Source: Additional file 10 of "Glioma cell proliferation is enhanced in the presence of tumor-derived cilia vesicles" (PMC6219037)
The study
The authors made patient-derived human glioblastoma cell lines that stably carry GFP-tagged, full-length mouse Arl13b, a membrane-bound GTPase found in primary cilia, inserted by piggyBac transgenesis. They film cilia in live, proliferating cultures and test how primary cilia relate to tumour cell growth.

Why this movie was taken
It is one of a set of time-lapse recordings describing cilia on living tumour cells. It shows clone C6 of the L0 line, with no drug or other treatment stated. Green is Arl13b:GFP, which marks the primary cilium; no nuclear dye is mentioned for this movie. Single panel, widefield epifluorescence, 40× air objective, adherent cells on a glass-bottom dish at 37 °C and 5% CO2. Exposure was 2.5 s per image. The caption gives one image every 10 min over 20 h, but the file has only 57 frames, so the exact period covered is unsure. No clock is printed. Scale bar 5 µm.

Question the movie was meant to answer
How does a labelled primary cilium on a live glioblastoma cell behave over hours, and do its shape, length or position change?

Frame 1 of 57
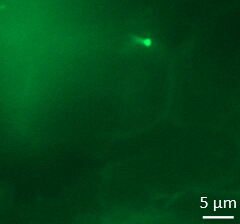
This glioblastoma cell carries a primary cilium, a single microtubule-based projection that grows from the mother centriole and is sheathed in its own specialised membrane. Arl13b, a GTPase anchored to that membrane by palmitoylation, is concentrated there, so Arl13b:GFP traces the ciliary membrane rather than the axoneme inside it. In other cells, intraflagellar transport balances tubulin delivery and turnover to set ciliary length, and the cilium is usually resorbed or shed as the cell re-enters the cycle and divides. Proliferating tumour cells put these demands in tension, and the movie asks whether one cilium stays stable, changes length or shape, or moves over hours.

At the start the cell is ciliated: Arl13b:GFP marks a short structure about 3–4 µm long, with an intense knob at one end and a dimmer, tapering shaft. The knob may be a swollen tip loaded with membrane and cargo, but without a basal body marker I cannot tell tip from base, and a cilium tilted through the focal plane would look similar. Faint lines nearby probably follow cell borders, where some Arl13b:GFP sits in the plasma membrane. The broad haze beside the cilium is probably out-of-focus fluorescence from a neighbouring, thicker or more strongly expressing cell.

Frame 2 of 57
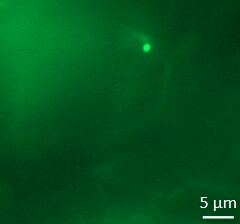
The cilium bends while staying in place: its dim shaft now arcs to meet the knob from one side, where before it ran almost straight into it, and the knob has shifted by about 1 µm. Primary cilia generally lack the machinery for regular beating, so the bend is probably imposed on a flexible axoneme by movement of the cell cortex, the anchored centriole or the surrounding fluid. The faint presumed cell border nearby also shifts by a comparable distance, which fits a cell that is remodelling or crawling, though the shape change shows the cilium was not simply carried along rigidly.

Arl13b:GFP stays intense in the knob but weakens along the shaft, with a narrow dim neck between them. The shaft may have tilted out of focus, so this is not evidence of shortening. Membrane constriction before shedding of the knob is possible, but the two parts still look connected or nearly so, and one frame cannot decide it.

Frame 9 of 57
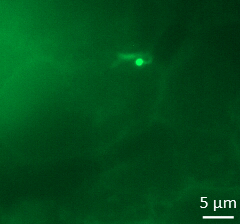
The cilium folds back on itself, while the intense knob stays attached through a thin curved segment. The shaft first becomes clearer, then within a couple of frames the outline turns into a hairpin, leaving the knob beside the shaft rather than at its end. That visible link weakens the idea of imminent shedding and makes the knob more likely a swollen, free distal tip. Bending this tight suits a slender distal region: in other primary cilia, axonemal microtubules drop out toward the tip, which should make it more flexible. A membrane tether lacking an axoneme would look similar.

Arl13b:GFP now follows roughly 7–8 µm of contour, but the cilium may have swung into the focal plane rather than grown. The whole structure also shifts by 2–3 µm, probably carried by cell or centriole movement. A faint fork at the opposite end could be ciliary-pocket or other periciliary membrane, or a second overlapping cilium; without a basal body marker, this remains open.

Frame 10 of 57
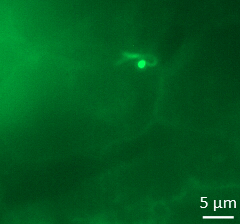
The cilium holds its hairpin for another interval while the bend relaxes slightly, so the fold is a posture the structure can keep rather than a momentary flick. The curved segment now traces a rounder, more open loop, reaching nearly 1 µm farther out, and the knob sits about 0.4 µm farther from the shaft. Arl13b:GFP still runs almost continuously around the bend into the knob, which again argues against shedding so far. A stiff axoneme would tend to spring straight, so either this segment is very compliant or the knob is held, perhaps by contact with the cell surface; the frames cannot separate these.

The shaft and its faint fork shift together by about half a micrometre, which favours a physical connection, such as periciliary membrane, over an unrelated overlapping cilium. The presumed cell borders also look sharper, suggesting a focus change, so the clearer loop is not evidence of growth or added Arl13b.

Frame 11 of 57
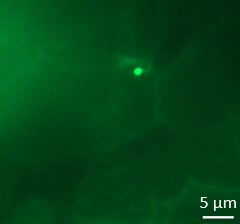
The cilium shifts by about 1 µm as a unit and keeps its hairpin: shaft, bend and knob all move in roughly the same direction. The folded shape is therefore carried along, probably by movement of the anchored centriole or the overlying cell surface. The nearest presumed cell border moves less and the more distant ones hardly at all, so drift of the whole field is unlikely to explain the full displacement. The knob moves slightly farther than the shaft, so some flexing continues.

Arl13b:GFP stays compact and intense in the knob, while the shaft turns broad and faint, losing about half its contrast, and its fork merges into the blur. The whole field dims by only about a fifth, so most of the shaft's change is local. This fits a cilium that spans depth, with the shaft tilting out of focus, better than resorption or Arl13b loss within one interval. The knob still has a faint link to the bend, so the cilium has not visibly shed it.

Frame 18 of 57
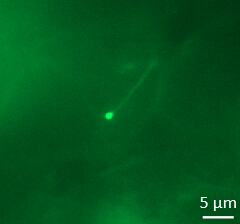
The cilium's distal arm extends and straightens, carrying the knob about 8–9 µm from its earlier position. The knob advances at about 1–1.5 µm per frame, while the old bend point wanders by only 1–2 µm. The thread between them is first kinked, then nearly straight, lengthening in projection from about 2.5 to 11 µm.

Sustained advance with the far end nearly fixed argues against whole-cilium transport. The arm may be growing, but at the stated 10-minute interval this would be unusually fast for axoneme assembly in mammalian primary cilia. The straightening fits tension at least as well: the knob may adhere to a neighbour or moving surface that draws out a membrane tether. Unfolding from depth could also contribute.

The knob remains intense and apparently attached, so shedding has not occurred. The old shaft is now a faint patch, barely linked to the bend, so the earlier hairpin reading is less secure; the bend point could be the ciliary base.

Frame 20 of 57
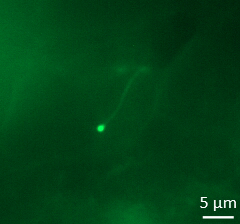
The cilium stops extending and goes slack, bowing into a gentle S with the intense Arl13b:GFP knob still attached. Most of the advance comes first: the knob moves about 2 µm while its other end follows by about 1 µm, stretching the span to roughly 12–12.5 µm. The knob then moves only about 0.5 µm while the far end comes toward it by about 1 µm. The contour stays near 12 µm, so the curve probably reflects approaching ends rather than resorption.

A thread under strong, sustained pull should stay straight, so any tension has probably eased. Slow, continuing growth is not excluded, but a flexible filament whose knob is held or dragging while its base moves would look like this.

The far end and the neighbouring faint patch travel together by 1.5–2 µm, probably with the cell surface or centrosome. That supports the far end as the base and the patch as periciliary membrane or a second cilium; without a centriole marker, this remains tentative.

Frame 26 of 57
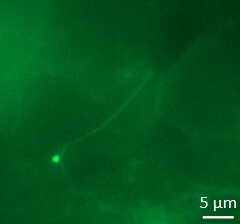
The thin process resumes lengthening, so the slackening in my previous note was a pause, not the end of extension. Its Arl13b:GFP knob advances about 9 µm, at 1–2.5 µm per frame mid-interval and then only about 0.5 µm at the end, while the presumed base wanders by 1–2 µm. The end-to-end span grows from about 12 to 20–21 µm, far more than the earlier slack could supply.

The thread shows no obvious thinning or dimming, so membrane is probably being added or drawn in from the cell rather than a fixed tube being stretched. Its persistent curve argues against a freely suspended, taut tether and makes axoneme-supported growth more plausible, though the speed remains unusual for a primary cilium. A tether pinned along a cell surface could also curve.

As advance slows, the distal few micrometres bend beside a faint new line, probably a cell border. Contact or adhesion there may be restraining the knob, which remains attached.

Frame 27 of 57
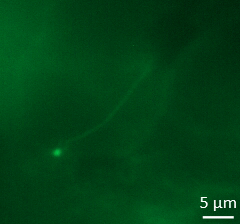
The cilium pauses its extension again. The knob and presumed base each shift by about 1 µm in roughly the same direction, so the end-to-end span stays near 20.5 µm. Moving both ends together fits transport by the cell surface, or by a small shift of the cells beneath it, better than growth or retraction.

The middle of the shaft moves much less than the ends, and its smooth curve tightens into a gentle bend there. That is probably a flexible process lying against, or lightly held by, a cell at that point; a uniformly taut, free tether would not bend this way. The distal few micrometres keep their hooked approach to the knob, consistent with a lasting restraint near the tip, although the border I suggested there is no longer visible.

Arl13b:GFP looks weaker and broader in the knob, but the background and borders also dim and blur, so a focus shift explains this better than protein loss. The last link to the knob is very faint, but no gap has clearly opened.

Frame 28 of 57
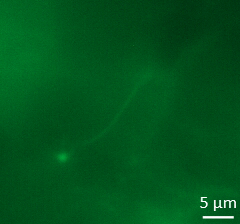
The cilium goes slack again as its ends come together. The presumed base moves about 1.5–2 µm and the knob about 1 µm, converging enough to cut the end-to-end span from about 20.5 to 19 µm. The shaft bows into a smooth S, so its contour shortens by at most about 1 µm, within the uncertainty of its blurred ends. Buckling of a flexible process, driven by movement of the cell surface or centrosome, therefore explains this better than resorption.

The middle of the shaft also swings sideways by about 1 µm and loses its localized bend, which weakens my suggestion that a cell was holding it there; any contact was loose or brief.

Arl13b:GFP can no longer be followed across the last 3–4 µm to the knob. The knob and nearby borders are blurred and the background is brighter, so defocus and poor contrast could hide a thin link. The knob shifts in a similar direction to the neighbouring shaft, favouring continued attachment, but shedding is not excluded.

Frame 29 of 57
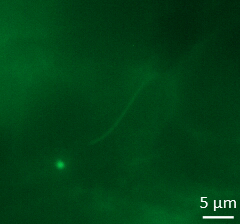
The cilium has probably parted from its intense tip knob, although a very thin membrane link could still join them. The shaft and knob are both sharper than before, yet the shaft ends abruptly and leaves a gap of about 5–6 µm with no traceable Arl13b:GFP. Overall defocus therefore no longer explains the missing link well, and my preference for continued attachment in the last note is weakened. A locally tilted segment could still be hidden.

The presumed base and the knob each shift by about 1 µm in diverging directions, restoring a span of about 20.5 µm, so renewed pull could have thinned or broken a weak neck. In other ciliated cells, actin-dependent scission releases tip membrane as vesicles, but nothing here shows that mechanism.

If released, the knob is probably stuck to a cell surface, because a free vesicle should drift much farther between frames. The remaining shaft, about 16 µm long, keeps its smooth curve and shows no sign of collapse or rapid resorption.

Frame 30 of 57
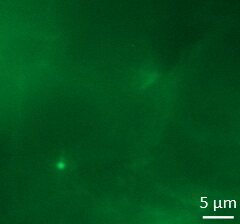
The cilium abruptly gives way to a bright basal stub. Within one interval the distal 10 µm or more of Arl13b:GFP-labelled shaft disappears, and a blurred streak about 3–4 µm long brightens at the presumed base, gaining very roughly as much signal as the shaft loses. That exchange fits a shaft drawn back into, or foreshortened over, its base better than shedding of the whole cilium, a fast route of loss in other mammalian cells (PMC6699714) that should not brighten the base.

The knob moves by only about 0.2 µm and stays compact, so its focus has not changed and it no longer behaves as if coupled to the shaft; this strengthens the case for separation and for adhesion of the knob to a surface.

Gradual cilium loss elsewhere averages about 0.08 µm per minute (PMC6699714), while this shaft shortens by at least about 1 µm per minute, so much of it was probably membrane without a full axoneme, if it truly retracted. Recoil after tip release is possible but not required. In another recording of this clone, a similar knobbed cilium collapses into a bright stub in about 40 minutes with its knob attached, and in a further one a shaft stays extended for hours after parting from its knob. A steep tilt would also give a short, bright projection. Later reappearance of the shaft would decide.

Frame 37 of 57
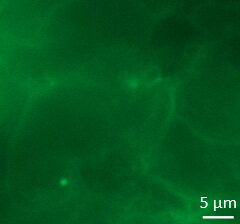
The separated tip knob now wanders on its own, and the long shaft does not come back, which strengthens the reading that the process collapsed or was lost rather than tilting briefly out of focus. The knob first loses its faint spur, moves up to about 2 µm in one frame, then slows and partly doubles back, ending only about 2.7 µm from its start. Such a slow, turning path fits a membrane vesicle loosely stuck to, or carried by, a moving cell surface; uptake by a cell is possible but not shown.

Midway, the knob loses about 40% of its Arl13b:GFP signal in one interval while staying compact, and it ends equally compact but still at about half its earlier signal. Blur accounts for a further, temporary dip, but defocus and the slight dimming of the field do not explain the lasting loss. The vesicle has probably shed membrane, as released tips of this clone do in other recordings, though no fragment is visible here.

As borders sharpen, the basal streak resolves into a spot and a short segment about 4 µm apart. The faint patch and the thread's proximal end kept nearly the same spacing before the shaft vanished, so these are probably the same two basal structures: a residual cilium and nearby membrane, or a second cilium.

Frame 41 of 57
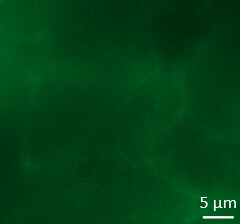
The released tip knob stops wandering and makes a sustained run, which suggests that a moving surface is now carrying it. After a small initial step it turns and moves about 2 µm per frame toward the neighbouring cell border, a net shift of roughly 6 µm. The presumed base stays within about 1–2 µm and the cell junctions beyond it do not move with the knob, so field drift is unlikely. At the stated interval this is about 10 µm per hour, comparable to cell crawling or slow cortical flow. A free vesicle would probably scatter more, and motor-driven transport inside a cell is usually much faster, though brief bursts could average to this.

Arl13b:GFP in the knob fades to a faint smudge, and the basal spot loses its outline. The borders blur and the background dims too, so defocus, perhaps with bleaching, prevents reading this as membrane breakdown, uptake or resorption of any remaining cilium. The long shaft has not visibly returned, but a thin process would now be hard to detect.

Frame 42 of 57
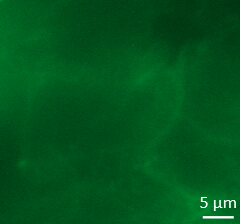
The released tip knob survives its run as a compact Arl13b:GFP spot. Its recovery from a faint smudge within one frame, as the cell borders also sharpen, supports defocus over membrane breakdown. Bleaching alone could not reverse this way. The knob moves only about 0.8 µm, less than half its recent step, and now lies close to the line of a faint presumed cell border. It may be slowing against or along that membrane, but the junctions on the far side shift by a similar distance in roughly the same direction, so this step could be shared cell-sheet movement or drift.

At the presumed base, Arl13b:GFP again forms a blurred streak about 3 µm long, which fits a short residual cilium or a membrane fold. Because the background brightens too, this is not evidence of regrowth or new Arl13b. With contrast improved, no long shaft joins streak and knob, now about 24 µm apart, so separation remains the better reading.

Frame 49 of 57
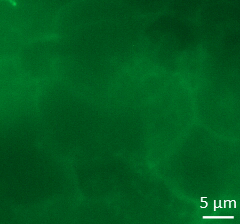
The cell margins remodel and appear to carry the released tip knob with them. The knob turns inward, shifting about 4 µm overall at roughly 1 µm per step, while sitting on the cell's curved faint outline. On the far side, the border bulges and its three-way junction moves nearly 3 µm, but the lower junction moves only about 1 µm. This uneven movement fits active cell borders better than field drift and supports attachment to the cell surface.

The knob is last clear as a compact spot one frame before the end, then loses more than half its remaining contrast while the far borders and the neighbour's cilium stay sharp. General blur therefore does not explain its final fading. It may have broken up, been taken up, or left the focal plane locally.

The streak at the presumed base loses about two-thirds of its signal as the borders sharpen, leaving haze and at most a faint segment. It may be a resorbed or tilted residual cilium, or a membrane fold that flattened, so my residual-cilium reading is weaker.

An intense short rod enters from a neighbouring cell, probably a second cilium. Its strong Arl13b:GFP signal makes general bleaching an unlikely explanation for the missing shaft.

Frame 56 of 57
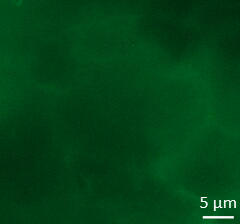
The tumour cells keep remodelling their contacts, and a short Arl13b:GFP structure briefly lights up where the original cilium's base was last seen. It appears as a short rod, turns within one interval into a hook or small loop about 2 µm across, then shrinks to a faint spot and is lost. Its contrast is about twice that of the faint segment there before, and its place, within about 1 µm of that segment, makes a residual cilium a good candidate. A membrane ruffle or vesicle could look the same, and it does not show regrowth of the long shaft.

Other short curved profiles appear near the lower junctions and fade. None can be securely matched to the released knob, so its uptake or loss is unresolved. On one side of the central cell, the three-way junction shifts outward by about 2–2.5 µm, and on the other an angular border gives way to a faint oblique line. These uneven movements fit active cell crawling or cortical tension, though blur makes the final positions uncertain.

The neighbour's probable cilium changes from an intense rod to a weak ring about 1.5 µm wide, in the same frame that the borders lose sharpness. Defocus therefore explains the ring best, though curling is possible. With focus poor from then on, the later absence of both structures cannot show whether a residual cilium was resorbed.

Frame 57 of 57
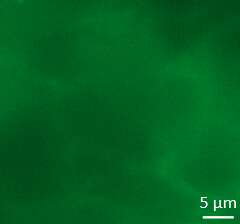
The tumour cells show no clear biological change over this last interval: the broad cell outlines stay in place, and no cilium, shaft or released knob reappears. The background rises everywhere, including the darkest areas, but this only restores the brightness seen before one dim exposure. It reports a fluctuation in illumination or stray light, not a burst of Arl13b:GFP production. The borders stay as blurred as before. The neighbour's ring shifts partly out of view, so only its lower arc remains, and this does not help decide between defocus and curling.

The movie therefore ends without showing the fate of the original cilium's base. Its firmest evidence is earlier: a flexible process that folded, lengthened to about 20 µm in spurts, probably parted from its tip knob, then gave way within one frame to a brighter basal streak. Whether that process was axoneme or mostly membrane tether, and whether the cell kept or resorbed a remnant, remains unresolved without axoneme and centriole markers.

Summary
The glioblastoma cell bears a primary cilium, whose membrane is marked by Arl13b:GFP. In other cells, intraflagellar transport and membrane delivery maintain the cilium, and its membrane can be released from the tip. Times assume the stated 10-minute interval; companion 20 h recordings of this clone run to 121 frames, so this file probably shows only part of its recording.

The cilium starts as a 3–4 µm projection with an intense knob, then bends into a hairpin and travels with the cell surface (frames 1–11, 0–1.7 h). A thin process extends in spurts, reaching about 20 µm by frame 26 (4.2 h), and slackens as its ends approach at frame 28 (4.5 h). At frame 29 (4.7 h) a gap of about 6 µm separates shaft and knob, and at frame 30 (4.8 h) the shaft gives way to a brighter basal streak. The knob then wanders, loses about half its signal around frame 34 (5.5 h), and moves along the cell margin until frame 48 (7.8 h). Cell contacts keep remodelling. A short structure appears briefly near the old base (frames 50–52, 8.2–8.5 h), but by frame 57 (9.3 h) neither knob nor cilium is recognisable.

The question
The movie answers this partly. The labelled cilium is dynamic in shape, length and position: it folds and shifts (frames 2–11), lengthens from an apparent 3–4 µm to about 20 µm (frames 11–26), bows (frame 28), probably sheds its tip (frame 29) and loses its visible shaft (frame 30). Bending, displacement and lengthening of the thin process are clear. Whether this is axoneme growth or a drawn-out membrane tether is not, because Arl13b marks membrane only, and tilt may exaggerate early length changes. Separation is probable. A residual cilium may persist at the base, but fading focus after frame 51 leaves this open. One cilium cannot show what is typical.

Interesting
1. The process lengthens in spurts of up to about 2.5 µm per frame (frames 11–26). A knob stuck to a moving surface may pull out a membrane tether, but in another recording of this clone a knobbed cilium also extends and then shortens within hours, so fast length change may be common here. My confidence that tension contributes is low to moderate. Labelling tubulin and a centriole marker, with z-stacks every minute, would test it; microtubule or actin inhibitors could follow.

2. The knob persists after separation, loses about half its Arl13b:GFP while still compact (frames 33–37), and moves with the cell margin until frame 48. It may be a released ciliary vesicle that sheds membrane on a cell surface, which could pass signals between tumour cells. Release is probable; transfer is a guess. Co-culture with unlabelled cells carrying a different membrane marker would reveal docking or uptake.

3. The shaft vanishes within one interval of the gap appearing, while the base brightens by a roughly similar amount (frames 29–30). Collapse into the base would fit, but tilt could mimic it. Tip release need not be the trigger: in other recordings of this clone, one cilium shortens to a bright stub with its knob attached, and another stays extended after losing its knob. Confidence in recoil is low. Laser-cutting the process near the knob during fast volumetric imaging would show whether it recoils.

